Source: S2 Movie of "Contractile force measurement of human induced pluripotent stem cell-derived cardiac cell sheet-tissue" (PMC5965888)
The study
The authors grow purified cardiomyocytes derived from human iPSCs (line 201B7, puromycin-selected) as a confluent sheet on a temperature-responsive dish, transfer the sheet by cooling onto a fibrin gel sheet with plastic handles, and build a device to measure its contractile force.

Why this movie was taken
It is part of the basic description of the sheet after transfer. During transfer a high-potassium medium was used to suppress contraction; it was then replaced with ordinary culture medium. The movie was recorded 3 days after transfer. It is a single-panel phase-contrast view of untreated tissue, with no fluorescent marker; brightness and colour do not report any molecule. The first and last frames show different fields. The grid-like object at the left of the first frame is probably the mesh of the 3D-printed handle, but it is not labelled. No clock or scale bar is visible; frame interval, playback speed and magnification are not stated.

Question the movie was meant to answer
What is the state of the cell sheet on the gel after transfer, and does anything in it move, where and with what timing?

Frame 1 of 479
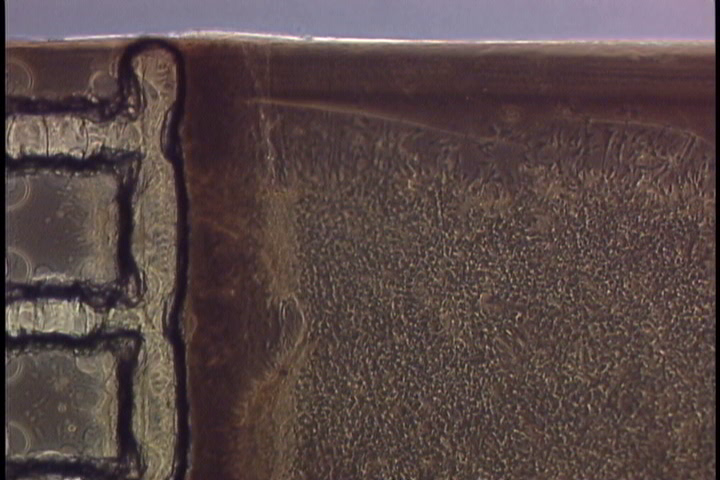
The system is a sheet of human iPSC-derived cardiomyocytes lying on a soft fibrin gel, whose handle (probably the mesh beside the tissue) will later couple it to a force gauge. Such cells typically fire spontaneously. Each action potential admits calcium through L-type channels, the sarcoplasmic reticulum releases more, and myosin pulls on actin until calcium is pumped away. Gap junctions pass the depolarisation between neighbours, so a well-coupled sheet contracts almost as one, and fibrin is compliant enough to let it shorten. The high-potassium medium used during transfer probably held the cells depolarised, with sodium channels inactivated. That block should reverse on washout, so the movie tests whether beating has returned and whether it is coordinated.

Three days after transfer, the tissue persists as a broad, densely textured layer with no obvious tears or large holes, consistent with a sheet that survived transfer and stayed attached. Toward the free edge of the gel the texture gives way to sparser, elongated features, perhaps cells spreading outward or a thinner, wrinkled margin. The dense layer stops short of the handle, leaving a band of what is probably mostly gel to transmit force. A single frame cannot show whether the cells are contracting or resting; that needs displacement in later frames.

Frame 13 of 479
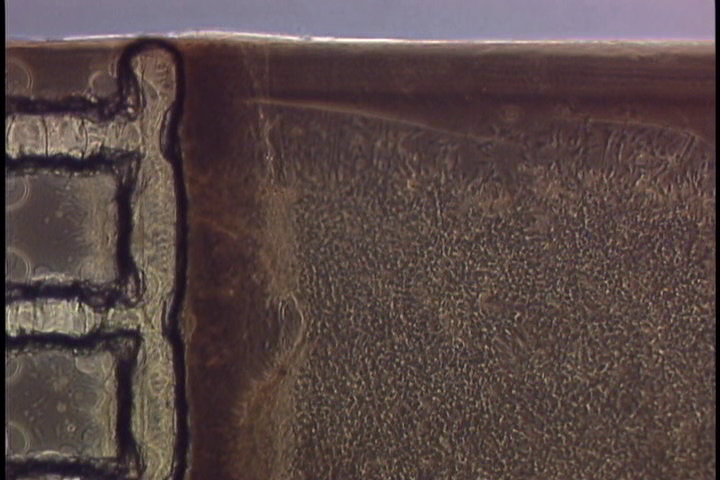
The sheet is visibly at rest over these frames. The dense cell layer, its thinner margin near the gel's free edge and the curved fold at the border facing the handle all hold their positions, and no shortening or recoil stands out from the slight flicker between frames. The handle does not shift either, so nothing shows force reaching it.

The simplest reading is that the cardiomyocytes are between beats, with cytosolic calcium low and few myosin heads bound to actin. In hiPSC-derived cardiomyocytes generally, spontaneous beats are often a second or more apart, so if this plays at near video rate, 12 frames could easily fall within one diastole. The pause therefore does not show that the potassium block persists or that the cells are damaged. Contractions too small to see at this magnification, or held back by the gel, also remain possible.

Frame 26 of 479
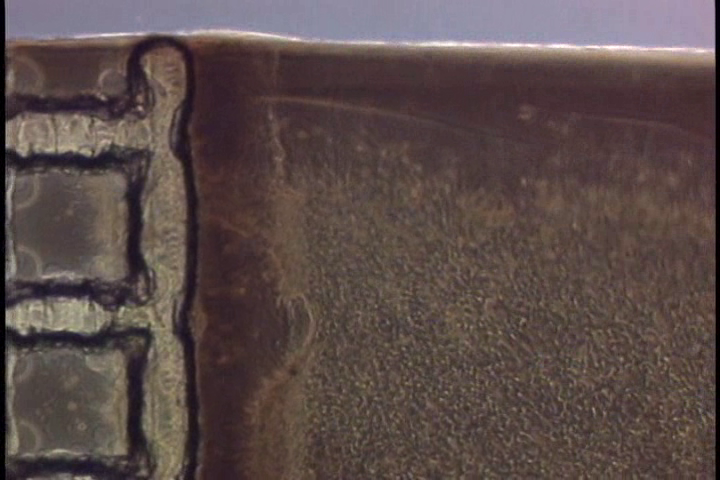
The sheet is contracting: cardiomyocytes shorten together and pull the gel and handle with them. From rest, the handle is drawn toward the tissue while the gel's free edge bows inward, most strongly away from the handle. This convergent, uneven deformation is not what stage drift would give. The pull peaks around frame 19 and then eases more slowly; by frame 26 the handle and edge have only partly returned. The margin also loses its sharp cell texture, probably because the compliant gel lifts or tilts out of focus.

Such a large, single pull suggests that many cells fired nearly together, with excitation spreading through gap junctions, though no wavefront is resolved. The fast rise fits calcium release and crossbridge recruitment; the slower fall fits calcium reuptake and crossbridge detachment, with gel elasticity helping recoil. The earlier stillness was therefore probably diastole, and the potassium block has evidently reversed. Force does reach the handle, across the band of gel.

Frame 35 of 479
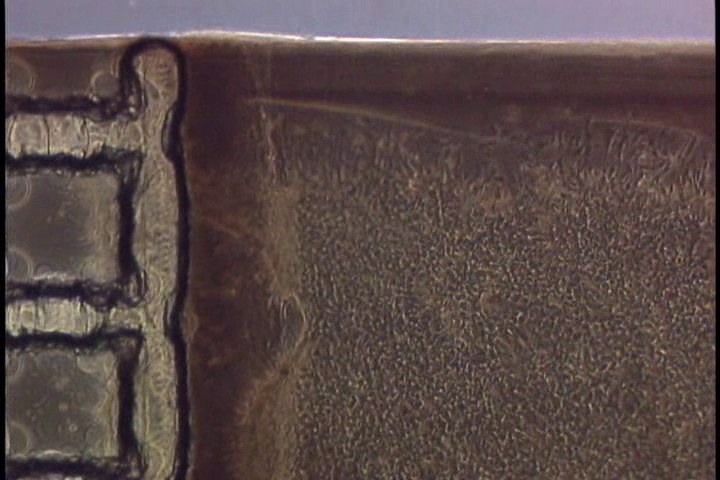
The sheet is completing its relaxation and settling into diastole. The cardiomyocytes give up their remaining tension, so the handle slides back away from the tissue and the gel's free edge flattens outward. Most of this return is over by about frame 31 and little moves afterward. The slowing recoil fits falling cytosolic calcium, probably through SERCA reuptake and sodium-calcium exchange, with crossbridges detaching while the strained fibrin restores length.

Along the gel's free edge, the elongated cells and the dense layer beside them become sharp again. Their earlier loss of texture was therefore reversible, which supports the gel tilting or lifting out of focus rather than cell damage or detachment.

The handle and the sheet's border fold move back by similar amounts, so the gel band between them acts mainly as a tether, with little visible stretch. Because the handle yields, the cells are shortening here, not contracting isometrically. No second beat begins in this interval, so rhythm cannot yet be judged.

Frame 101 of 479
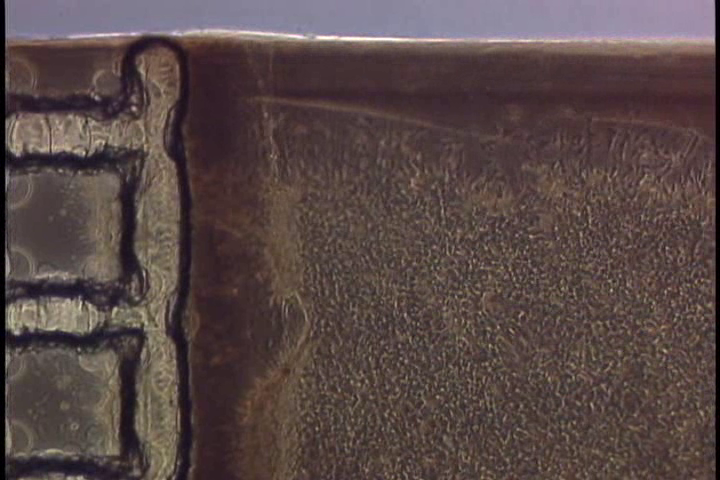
The sheet has beaten twice more, so the first contraction was not a one-off twitch. The cardiomyocytes shorten from about frame 48 to a peak near 53, rest through frames 67 to 80, then shorten again within about six frames. Each time they haul the handle toward the tissue and draw the free edge inward in the same pattern as before. The second of these pulls peaks near frame 87 and is almost fully released by 97. The handle travels the same distance in all three beats, about a seventh of its mesh spacing, so neither the pull nor the load has visibly changed.

By frame 101 the handle, border fold and margin have shifted slightly since frame 35, but all together and by the same amount. That is drift of the whole construct or stage, not creep: distances within the tissue are kept, nothing has visibly detached, and the fibrin recoils elastically.

No pacing is described, so the firing is probably spontaneous; in other hiPSC-derived cardiomyocytes, lack of IK1 leaves the resting potential unstable and lets spontaneous action potentials arise (PMC6990378). The peaks lie about 34 frames apart.

At frame 84 even the handle is smeared, so fast motion adds to the blur; the margin's persisting softness at frame 88 still suggests tilting or lifting.

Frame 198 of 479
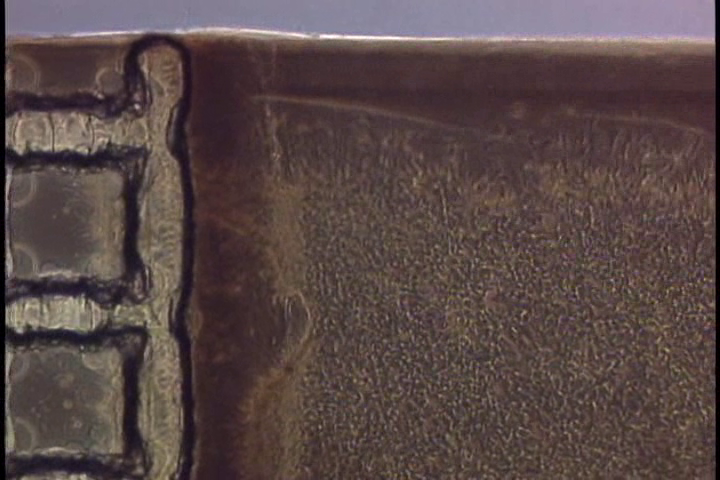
The sheet keeps beating, with no visible loss of tissue integrity after several cycles. Three beats fall in this interval, with peaks near frames 120, 153 and 187. In the last, the cardiomyocytes rest until about 181, reach peak shortening by 187, and have mostly let the handle and free edge return by 198. Frame 198 closely repeats frame 164, including the slightly soft cell texture near the free edge. The period is 33.6 frames, every interval since the first beat matches it to within a fraction of a frame, and the handle's travel is the same each time.

Such regularity is what a stable spontaneous pacemaker in the coupled sheet would produce. In other spontaneously beating hiPSC-derived clusters, though, intervals vary by about 3% on average (PMC6773847), so unmentioned pacing is not excluded.

The offset at 198 has two parts. Some is residual tension still being released. The rest is slow drift: in the rest phase before this beat, the handle, border fold, cells and rim had all moved together, by about a sixth of the handle's stroke since the start. Because their spacing is kept, this is movement of the construct or stage rather than creep. The sheet remains anchored, and the gel recoils elastically.

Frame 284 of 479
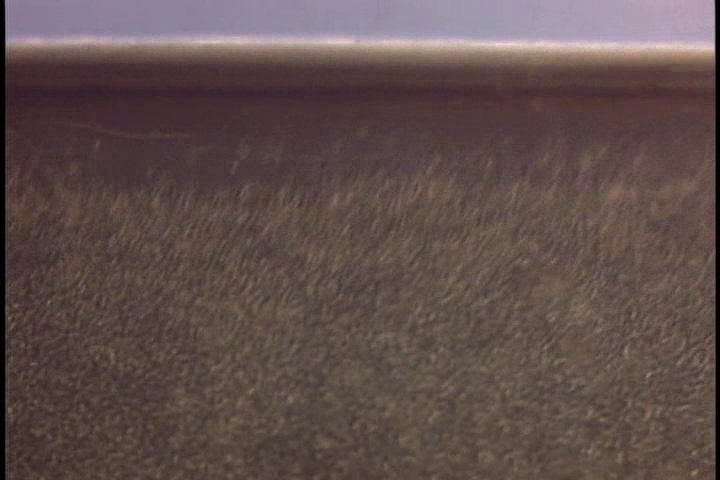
The sheet beats once more beside the handle, peaking near frame 221, and is still beating as the view pans away along its free edge from about frame 239, where the newly seen tissue contracts too. During the pan the cardiomyocytes hold the gel edge drawn inward, deepest near frame 255 and more strongly with distance from the handle. They let it flatten by about 267 and are near rest at 275 to 280, when the pan slows and the cell texture sharpens. By frame 284 another contraction has started: the edge shifts inward again, and cells near it smear mainly across the edge rather than along it, more than those deeper in the sheet.

These events fall where the 34-frame rhythm predicts, to within about half a frame, so this region probably shares the handle-side pacemaker through gap junctions. The two regions were mostly viewed at different times, though, so smaller conduction delays remain untested. The lengthwise streaks come largely from panning, which has slowed but not stopped by 284, not from cell alignment. The larger inward pull away from the handle suggests less constraint there.

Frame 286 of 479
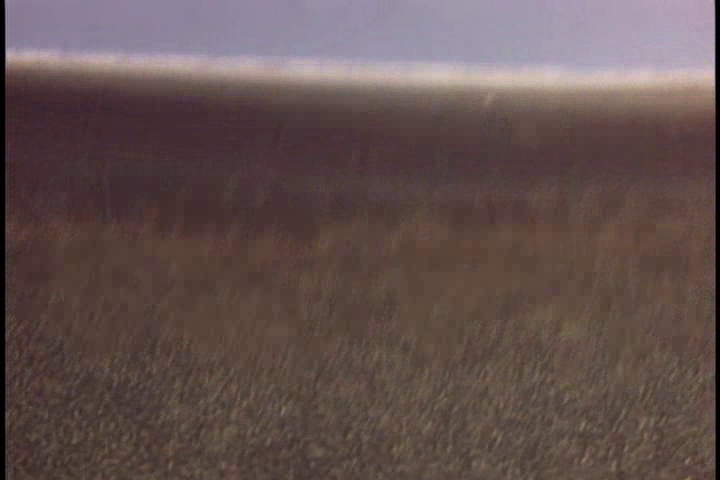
The sheet is in the fast rise of its next beat, which confirms the onset suspected at frame 284 and falls where the 34-frame rhythm put it. In only two frames the cardiomyocytes drag the gel's free edge inward, more in the second step than in the first, so shortening is still accelerating and the peak has not been reached. This fits calcium release in many cells at nearly the same time, with crossbridges recruited faster than they detach.

The edge moves further, and cell texture fades first, on the side away from the handle. That could reflect weaker constraint or slightly earlier activation, which two frames cannot separate. Cells deep in the sheet stay comparatively sharp and travel less than half as far as the rim, while the cellular margin appears to travel inward more than the gel rim. The rim is therefore probably stretched or tilted by its neighbours, although fast motion, remaining pan and compression also erase texture here.

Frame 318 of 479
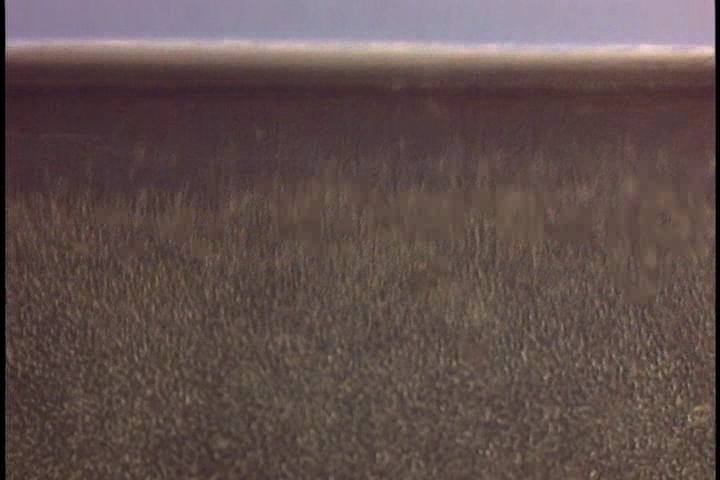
The sheet completes this beat, rests and begins another on schedule. The cardiomyocytes bow the gel rim most deeply near frame 288, are already easing at 291, and have released most of the bow by 297. They rest from 302 to 313, when margin and interior hold position. By 318 the next shortening has begun, about 34 frames after the previous onset, so the newly viewed region keeps the same rhythm. The still phase fits low cytosolic calcium while membrane potential drifts back toward threshold, if firing is spontaneous.

At 291 the rim is fairly sharp, yet cells beside it remain soft, supporting tilt or lift, although the view is still panning along the edge until about 300 and this also smears the cells. In diastole, separate elongated cells reappear beyond the dense layer, unmoved between 302 and 313; whether they are spread cardiomyocytes or residual non-myocytes is unknown. At 318 the margin cells already smear strongly across the edge while the rim has made only about a quarter of its eventual travel, consistent with cells pulling a compliant, passive gel border.

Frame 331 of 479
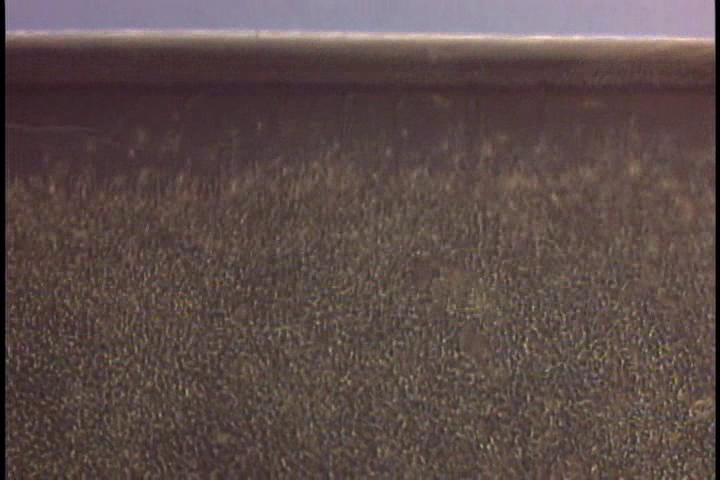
The sheet completes another full beat in this region, and the time course is clearly asymmetric. From the onset near 317 the cardiomyocytes need only about five frames to pull the gel rim into its deepest bow, near 322, then take about nine to release most of it by 331. That is what calcium release with rapid crossbridge recruitment, followed by slower calcium reuptake and detachment, would produce.

The deepest cells in view start moving in the same frame as the margin but travel only about a quarter as far, so the tissue between them shortens across the edge, by roughly a fifth in projection. The cellular margin travels further than the rim itself. Near peak the rim is crisp but the outer cells are blurred, and sharpness returns from the interior outward as tension falls. This favours the compliant gel curling out of the focal plane and then flattening, more than motion blur alone; curling would also exaggerate the apparent shortening.

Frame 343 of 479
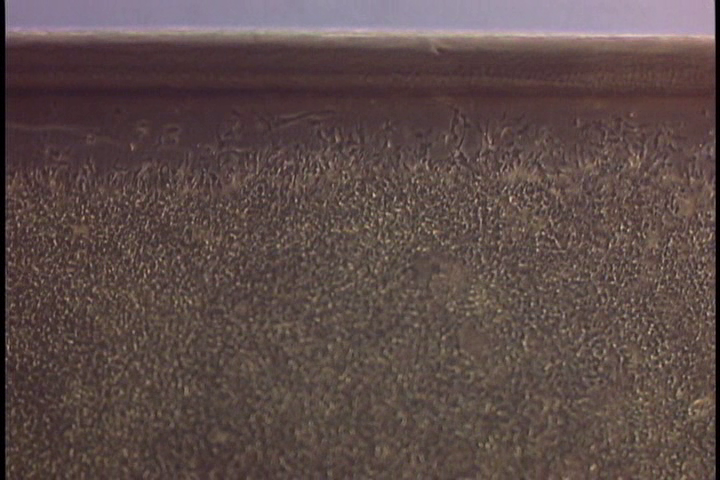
The sheet gives up the last of this beat's tension and enters diastole. The outer cardiomyocytes and the gel rim slide slightly outward, mostly by frame 333; from about 337 to 343, rim, margin and interior hold still. That is the same phase of rest as in the previous cycle, so relaxation is as repeatable as onset. Cytosolic calcium is probably near its diastolic level, with few crossbridges attached and the elastic strain in the fibrin spent.

The separate elongated cells beyond the dense layer reappear in their earlier positions, so they survive repeated pulling without visible detachment. Across-edge smear at 331 shows motion still contributed to their blur. However, as the margin sharpens, the deep cells soften while barely moving, and the dark inner border of the rim shifts inward as its outer edge moves outward. Both suggest that the gel tilts back as tension falls, although compression may explain part of the deep softening.

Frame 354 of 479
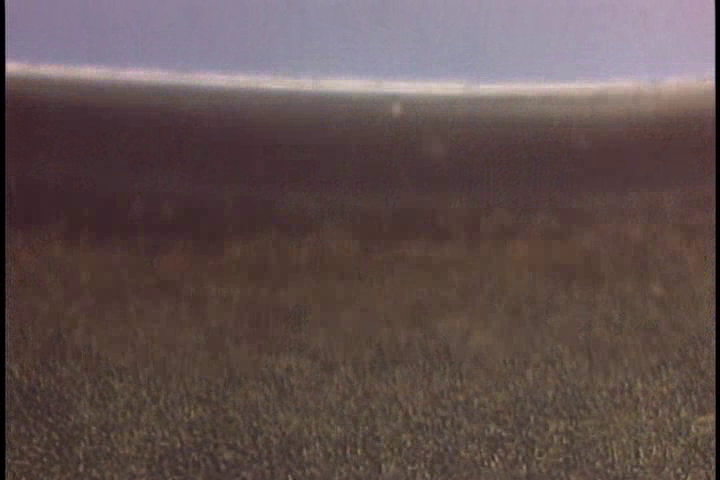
The sheet fires again, and the cardiomyocytes go from rest to near-full shortening in about four frames. Rim and cells hold still through 347 and hardly shift by 349. At 350 the cells smear across the edge, again about 34 frames after the previous onset, so the rhythm is unchanged.

The smear at 350 spans the whole visible length of the margin at once, so activation probably crosses this field within about a frame, as good gap-junction coupling would allow, although cells that fire late would also be tugged by their neighbours. It weakens with depth, but deep cells start moving in the same frame as the margin. A later start there therefore explains little; more likely each row's shortening adds to the next, giving the free edge the largest excursion.

By 354 the rim is bowed inward and crisp, so its motion has slowed, probably near peak tension. The outer cells remain blurred without directional streaks, which again favours curling out of focus, although compression adds to the loss.

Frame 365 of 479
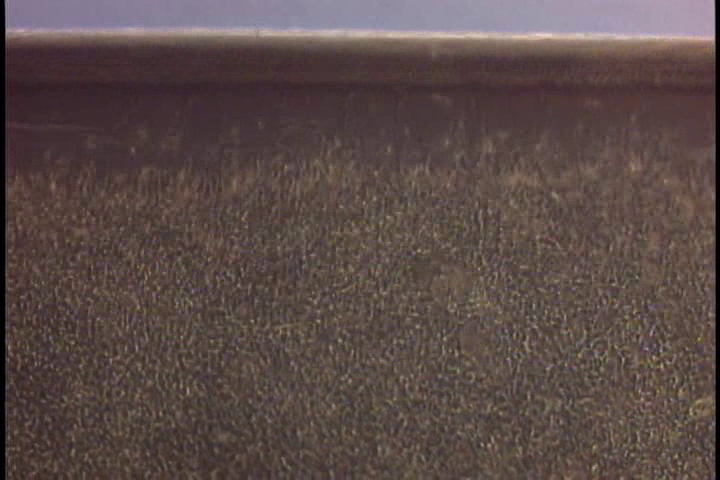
The sheet passes its peak and relaxes, and this beat shows that the fall has two phases. The cardiomyocytes hold the gel rim near its deepest bow through about frame 356 and yield a little by 358. The rim then runs outward fastest between 359 and 363, and is almost straight by 365. The hold could reflect calcium still high enough to keep replacing detached crossbridges. It need not, however: in isolated cardiac myofibrils relaxation also begins slowly after calcium has been removed, as crossbridges detach, and then accelerates as sarcomeres give and lengthen (PMC7932984). Here recoil of the strained fibrin could add to the fast phase.

The gel also appears to uncurl. Cell sharpness spreads from the interior to the margin, while the rim's dark inner border stays nearly fixed and its outer edge moves away, exposing a broader band. A speck in the gel approaches that border and fades there, as if it were turning out of view. Motion and compression still contribute to the blur, but tilt now explains more of it. The margin cells return at least as far as the rim.

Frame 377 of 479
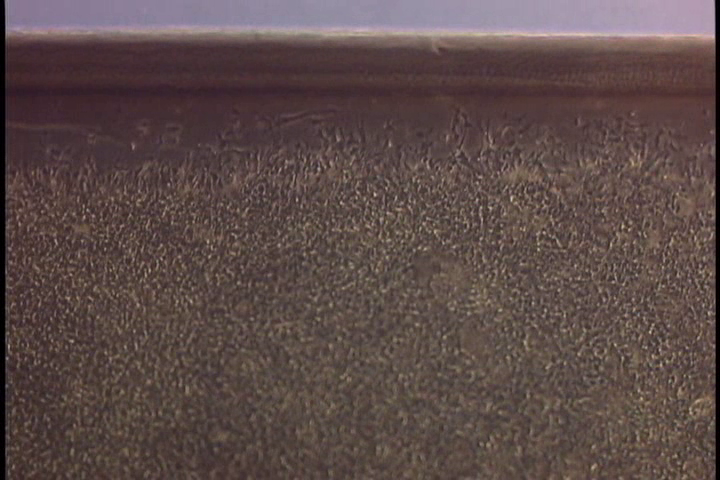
The sheet finishes relaxing and stays quiet in diastole. At frame 365 the outer cardiomyocytes still smear across the edge, so they were still sliding outward. By 367 most are crisp, and from about 369 to 377 the rim, margin and elongated outer cells hold still. Recoil stops without visible overshoot or ringing, as expected if the gel and surrounding medium damp the motion while the last crossbridges detach.

No small secondary twitch interrupts this rest. Calcium leaking from the sarcoplasmic reticulum can cause aftercontractions in other cardiac preparations; none is visible here, although weak or local ones could be missed. The pause instead fits low calcium and, if firing is spontaneous, slow depolarisation toward threshold. From the onset at 350, the 34-frame rhythm puts the next beat near 384.

As in the previous diastole, deep cells soften as the margin sharpens and the rim's inner border shifts slightly inward, so the gel's tilt back is also repeatable.

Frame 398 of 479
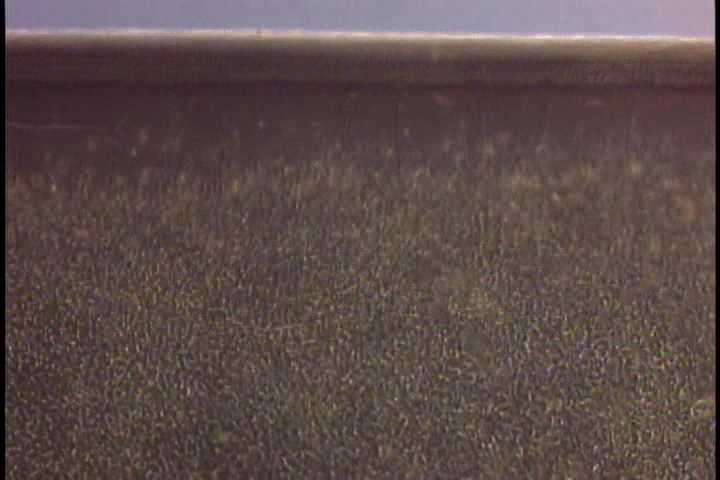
The sheet fires on schedule and nearly completes another beat. The cardiomyocytes are still at 381 and smear across the edge by 384, about 34 frames after the previous matching phase. Most shortening comes between 384 and 387; the rim is crisp and bowed most deeply at 388 to 389, and is already easing at 391. Calcium reuptake and crossbridge detachment, helped by gel recoil, then probably let it run out almost to its resting line by 398.

At 398 the margin cells remain soft, slightly inward and smeared, and the rim's inner border still lies outward of its resting place. Cells and gel are thus still settling after the outer edge has nearly returned, probably through residual tension and incomplete untilting.

Near peak the bow is deepest partway along, with less displacement toward both ends of this view. That resembles a sheet necking in between two restraints, probably the handles, rather than constraint simply falling with distance from one. A companion whole-tissue movie of such a sheet shows exactly this necking midway between two handles.

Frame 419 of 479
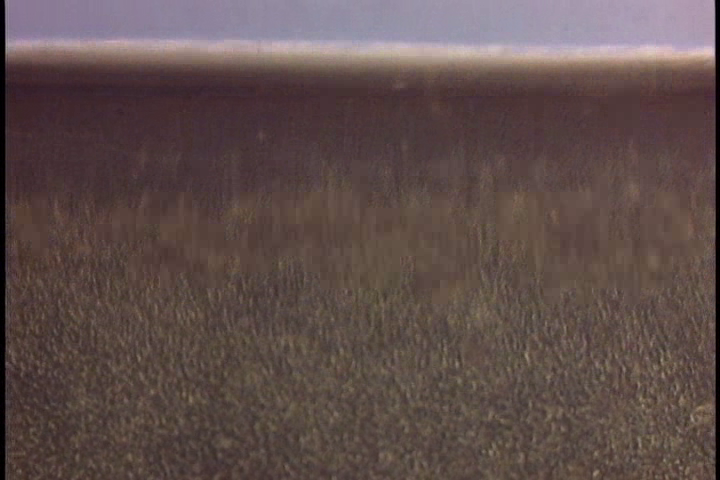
The sheet finishes relaxing, rests, and fires again on schedule. By 401 the margin cells are crisp and back in place, which supports the earlier reading that they were still settling at 398. They then hold still through 415, including the separate elongated cells beyond the dense layer, so repeated pulling has still not visibly dislodged them.

By 419 the next shortening is well under way, roughly where the 384 onset and a 34-frame cycle put it. The tissue thus spends about half of each cycle mechanically quiet, probably with calcium low, and the other half building and releasing tension.

The cellular margin appears to have moved inward more than the rim, while cells deep in the sheet have shifted only about a quarter to a third as far as the margin. Contracting cells therefore probably draw in and tilt a passive gel border. The across-edge streaks reach well into the sheet and reflect rapid shortening rather than cell alignment; compression also erases detail at the margin.

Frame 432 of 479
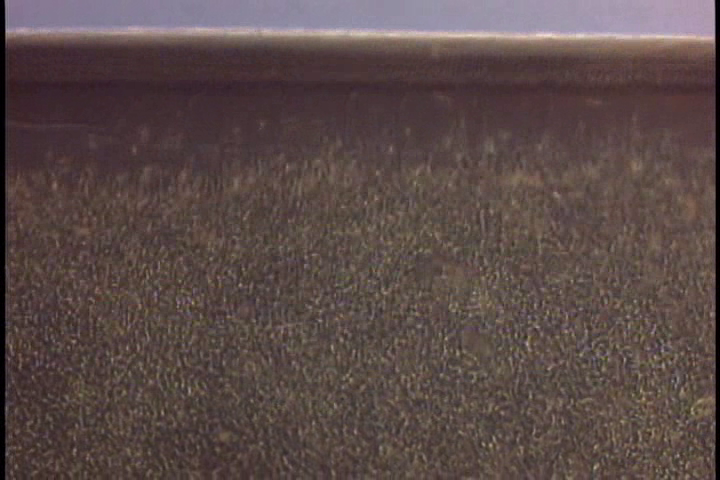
The sheet completes this beat, reaching peak shortening near frame 422. The cardiomyocytes pull in the rim fastest between 419 and 421, hold it with little movement until about 424, then release it more slowly, until it is nearly straight at 432. The hold and release fit crossbridges still cycling or detaching slowly at first, then calcium reuptake and faster detachment, assisted by the strained gel.

The cellular margin travels about one and a half times as far as the rim, so the cell-free gel band between them looks wider under tension. Two specks in that band also move apart toward peak and back together by 430, with similar spacing at 419 and 430. This could mean that the cells stretch fibrin, that the curved border rolls into view, or both; either way the deformation is reversible.

Sharp texture is back across most of the sheet at 432, but the outermost cells remain slightly soft and drawn out across the edge, so final settling is probably unfinished.

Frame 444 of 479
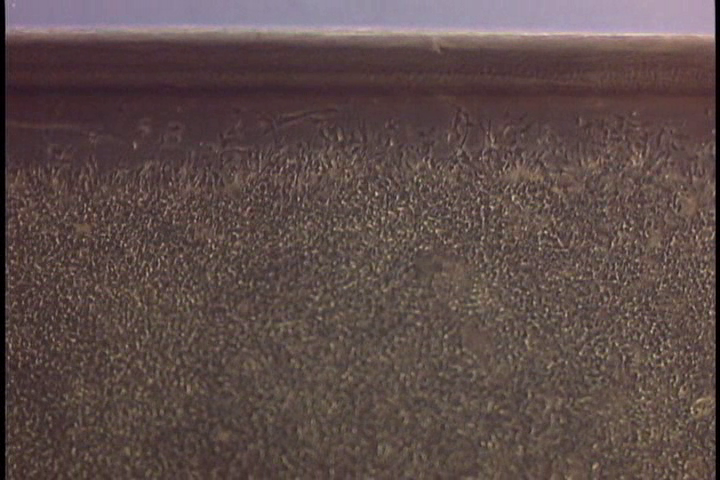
The sheet gives up its last tension and enters diastole again. The outer cardiomyocytes settle outward only slightly between 432 and 434, yet most of their sharp texture returns in that step. From about 436 to 444, margin, rim and interior hold still. Calcium is probably near its resting level, with few crossbridges attached. This supports the earlier reading that settling was unfinished at 432.

The small movement, set against the large gain in sharpness, suggests that the gel mainly untilts at this stage, although the across-edge streaks at 432 show that some sliding remained. Consistent with untilting, the rim's dark inner border shifts inward while its outer edge barely moves, and the deeper cells soften as the margin sharpens.

The elongated cells beyond the dense layer reappear in place, again showing no visible detachment. No early or secondary twitch interrupts the rest, and the 34-frame rhythm puts the next onset near 452.

